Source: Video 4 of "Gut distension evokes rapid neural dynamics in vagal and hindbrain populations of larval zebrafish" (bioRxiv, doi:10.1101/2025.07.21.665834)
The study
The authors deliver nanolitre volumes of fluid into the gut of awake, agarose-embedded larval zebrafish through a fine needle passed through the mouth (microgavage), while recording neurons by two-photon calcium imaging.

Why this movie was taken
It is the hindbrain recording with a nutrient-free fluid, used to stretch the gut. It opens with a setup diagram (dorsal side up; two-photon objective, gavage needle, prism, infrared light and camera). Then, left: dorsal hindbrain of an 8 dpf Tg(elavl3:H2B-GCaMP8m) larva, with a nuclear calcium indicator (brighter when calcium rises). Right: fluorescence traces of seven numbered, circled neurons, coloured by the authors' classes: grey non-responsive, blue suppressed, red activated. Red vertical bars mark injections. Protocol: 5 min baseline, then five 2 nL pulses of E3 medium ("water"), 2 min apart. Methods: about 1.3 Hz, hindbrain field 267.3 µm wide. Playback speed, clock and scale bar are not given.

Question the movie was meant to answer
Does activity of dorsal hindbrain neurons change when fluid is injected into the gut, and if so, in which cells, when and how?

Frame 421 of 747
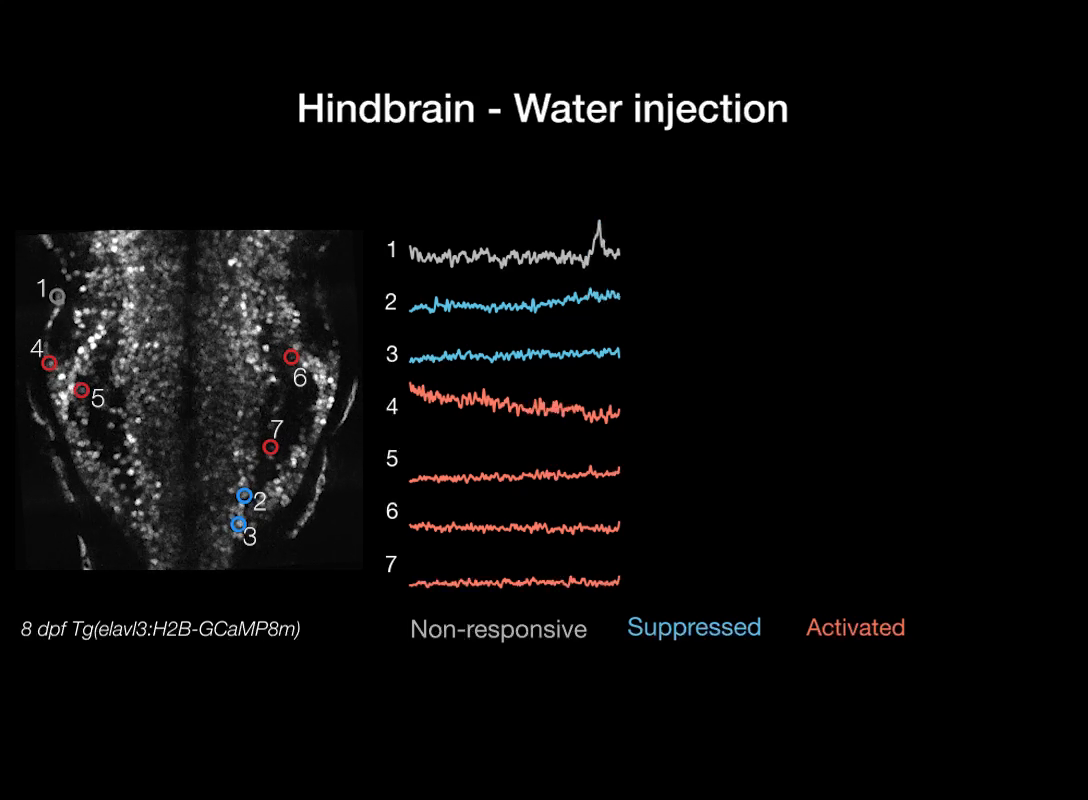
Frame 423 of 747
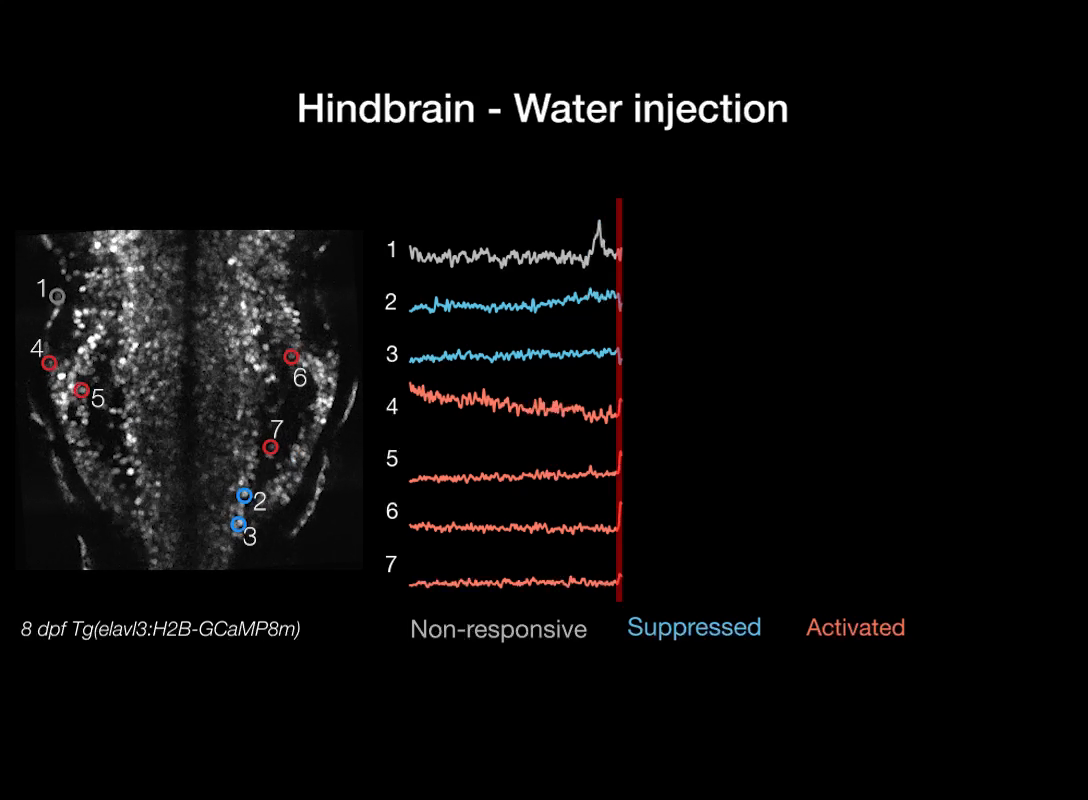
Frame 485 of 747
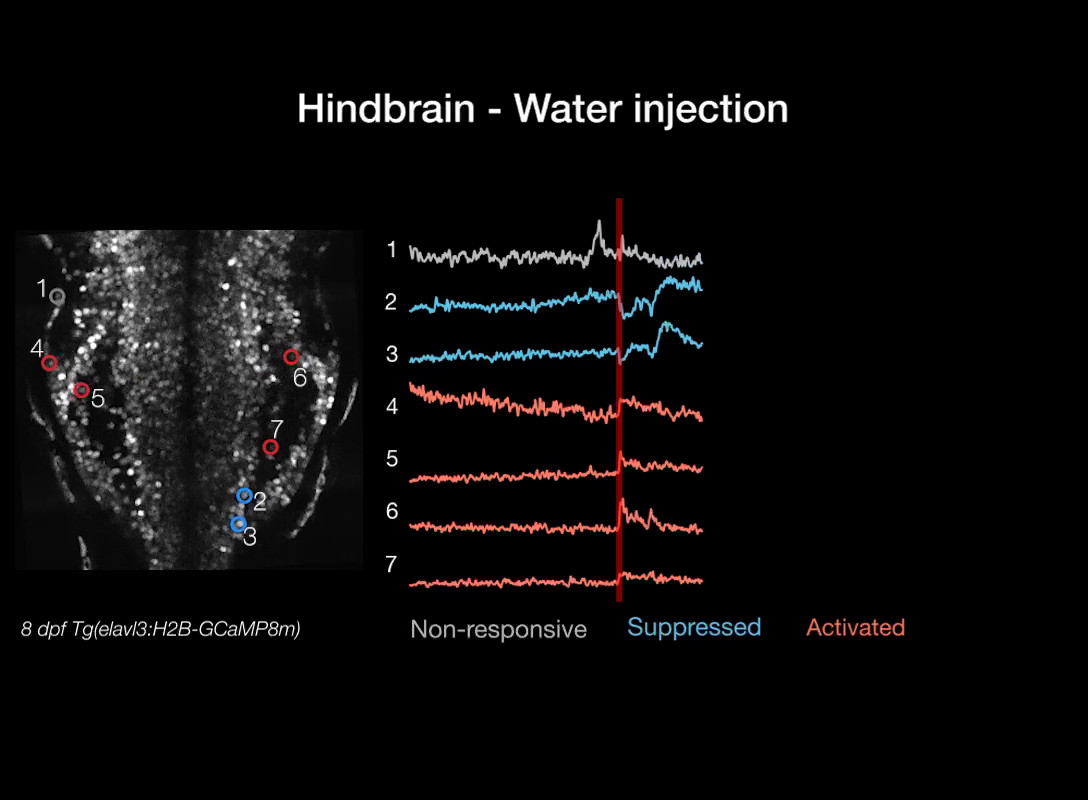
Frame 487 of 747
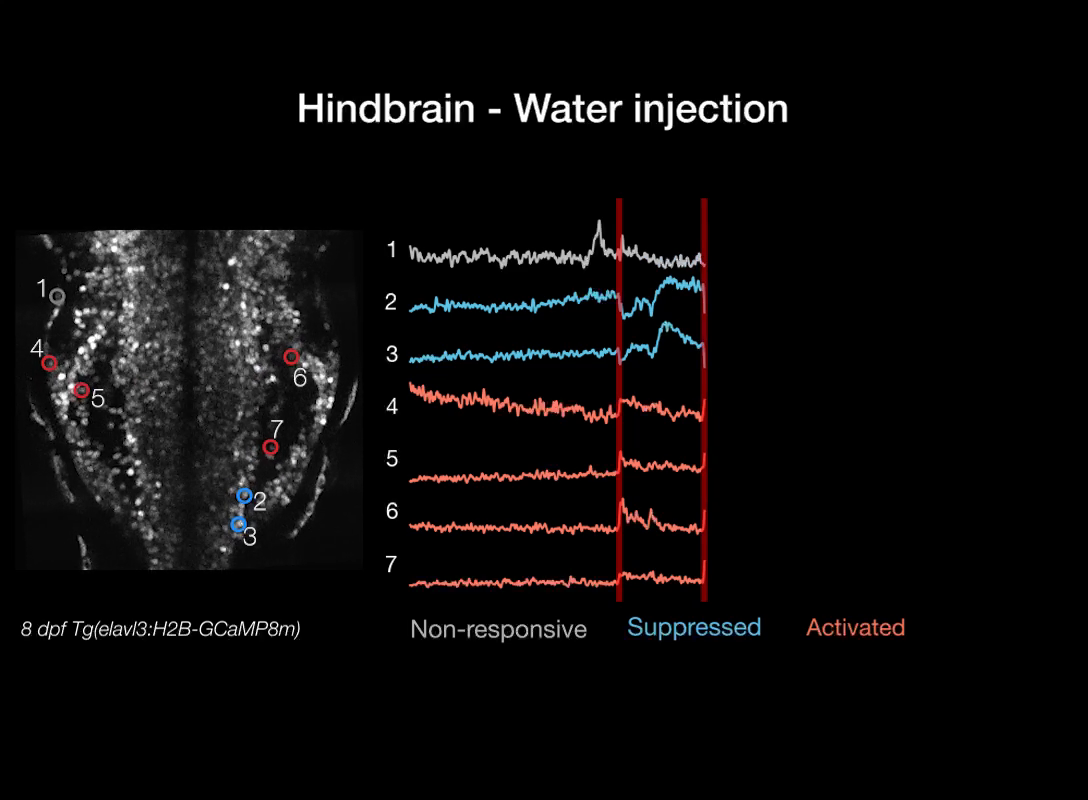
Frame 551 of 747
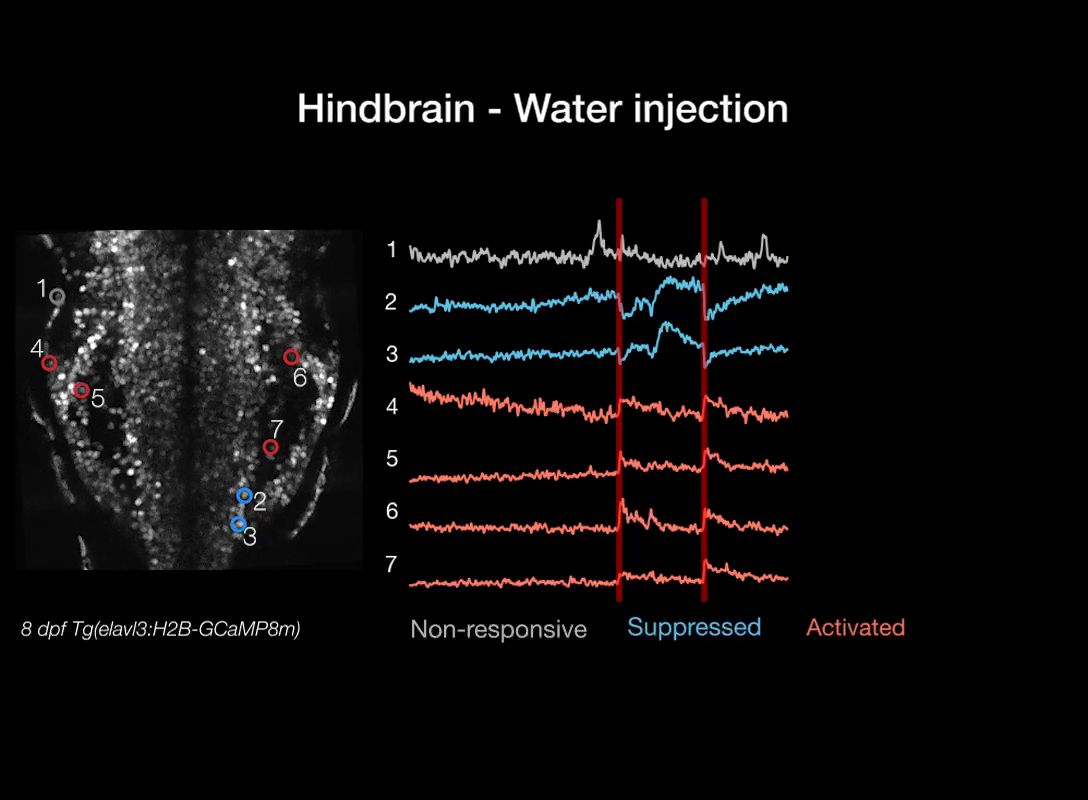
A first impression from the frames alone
Unmarked bilateral hindbrain burst about 45 s after the first pulse. Seen: with no injection mark and hardly any movement of the flanking tissue, some 50 of about 350 nuclei brighten and few dim, and neuron 6 makes a second peak. It happens once, and pulse two is not followed by a similar event. The brightening pattern differs from the injection response, so a simple replay is unlikely. Inference: a swim attempt, an arousal event, or a delayed gut event such as a contraction, reflux or passage of the first fluid into the next gut segment. The last would mean the hindbrain reports gut motility as well as injected volume. One event cannot separate these.

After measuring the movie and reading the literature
One unexplained hindbrain burst between gut injections
About 45 seconds after the first squirt of fluid into a baby fish's gut, with no injection marked, some 40 hindbrain cells on both sides flashed together once and a smaller set then brightened slowly; the flash is real activity, but its cause is untested and a spontaneous or movement-related burst is the likeliest guess.

Between the first and second injections into this larva's gut, part of the hindbrain becomes active without an injection mark. What caused it cannot be tested here: no tail or gut video accompanies this recording, and there is one event in one fish and one plane.

The observation itself holds. Of 578 nucleus-sized spots, 55 brighten and 2 dim at frames 445-447, about 43-46 s after pulse one; no baseline moment shows more than three. The core is a flash in 41 spots, 17 left and 24 right, that rises nearly together and decays within about 10 s. The same selection finds 3, 1, 4 and 0 spots after the later pulses. The flash is not a replay of the injection response, and brain position and flank tissue hardly change at its onset, so it is very probably neural.

A slow rise in 44 mainly caudal-lateral spots follows. Many are suppressed by pulses, which first looked telling. A control removed that: spots recovering after the other four pulses are even richer in suppressed cells. What remains unusual is overshoot. Twenty-one of 44 exceed their level before the pulse, against 2, 0, 5 and 1 later; sixteen of the 21 lie on the right and only six are pulse-suppressed. Tissue relaxation overlaps this rise, so its neural share is uncertain.

A spontaneous or motor-related burst is my best guess, about 60 per cent. The nearest opened paper, PMC6134141, describes medial hindbrain cells locked to swimming, though the medial bias here is modest. In the vagal movie two neurons rise together minutes before any injection. The authors mention spontaneous or motor-related activity, and their Figure S4B shows peaks scattered over the interval.

Some evidence points the other way. One vagal neuron peaks about 63 and 67 s after two pulses, and a few traced hindbrain neurons move in their pulse direction at onset. A delayed gut event keeps about 20 per cent. The quiet baseline decides little: given the time analysed, one random event would fall after injection about 71 per cent of the time.

The paper does not describe this burst in the passages read, and its response plots end at 30 s. What is left as new is small: one unmarked population event between gut pulses. The test is to align the infrared video with it and compare event rates before and after filling across fish.

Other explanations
1. Delayed gut event (contraction, reflux, passage): about 0.2. For: the event follows the first filling; traced neurons 6 and, briefly, 2 and 3 move in their pulse direction; one vagal neuron in another fish peaks at similar delays after two pulses. Against: pattern not pulse-like; not repeated after four further pulses; histogram without a prominent delay. The recruitment of pulse-suppressed spots, which I first counted for it, is ordinary recovery.

2. Axial movement or focus: under 0.05 for the flash. For the slow rise it is open in part, since tissue relaxes from 451. The overshoot and its absence in neighbouring caudal-lateral spots (median +0.133 against -0.005, a comparison of spots partly selected for rising) argue against it as the whole explanation.

3. Recovery from pulse-one suppression: explains much of the slow rise, including its richness in suppressed spots; not the flash, nor the 21 overshooting spots.

4. Unmarked leak from the needle: about 0.05. No pulse-like displacement or suppression.

5. Unspecified: the rest.

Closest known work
PMC6134141 (opened in passages): restrained larval zebrafish, hindbrain calcium imaging with tail tracking; a medial glycinergic stripe active at swim bouts. Same: hindbrain cells, including medial ones, active together in a brief bout. Differs: visual stimulus, recorded tail, no gut stimulus. Left as new: only that one such burst occurs between gut pulses, followed by an overshoot in 21 of 44 slow-rising spots.
Source preprint 10.1101/2025.07.21.665834 (opened): same recording, injection-locked analysis.
PMC4841782 (not opened, abstract opening only): spontaneous locomotion-related hindbrain populations.
Searches for gut-related precedents gave nothing closer.

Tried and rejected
Replay of the injection response: rejected by per-spot correlation. Lateral shift and image-gradient effect: correlation 0.04 at onset, no jump. Focus change at onset: absent in flanks. Duplicate frames: none. Recurrence of the pattern: none. My own claim that the slow wave specifically recruits pulse-suppressed cells: dropped, because the same selection after every other pulse gives the same or stronger enrichment. Late negative correlation as a special feature: dropped. Video 3 image detector: failed its positive control; the first readings of trace 5 in checks missed its baseline event (the a check window overlapped trace 4) and were replaced by a check.

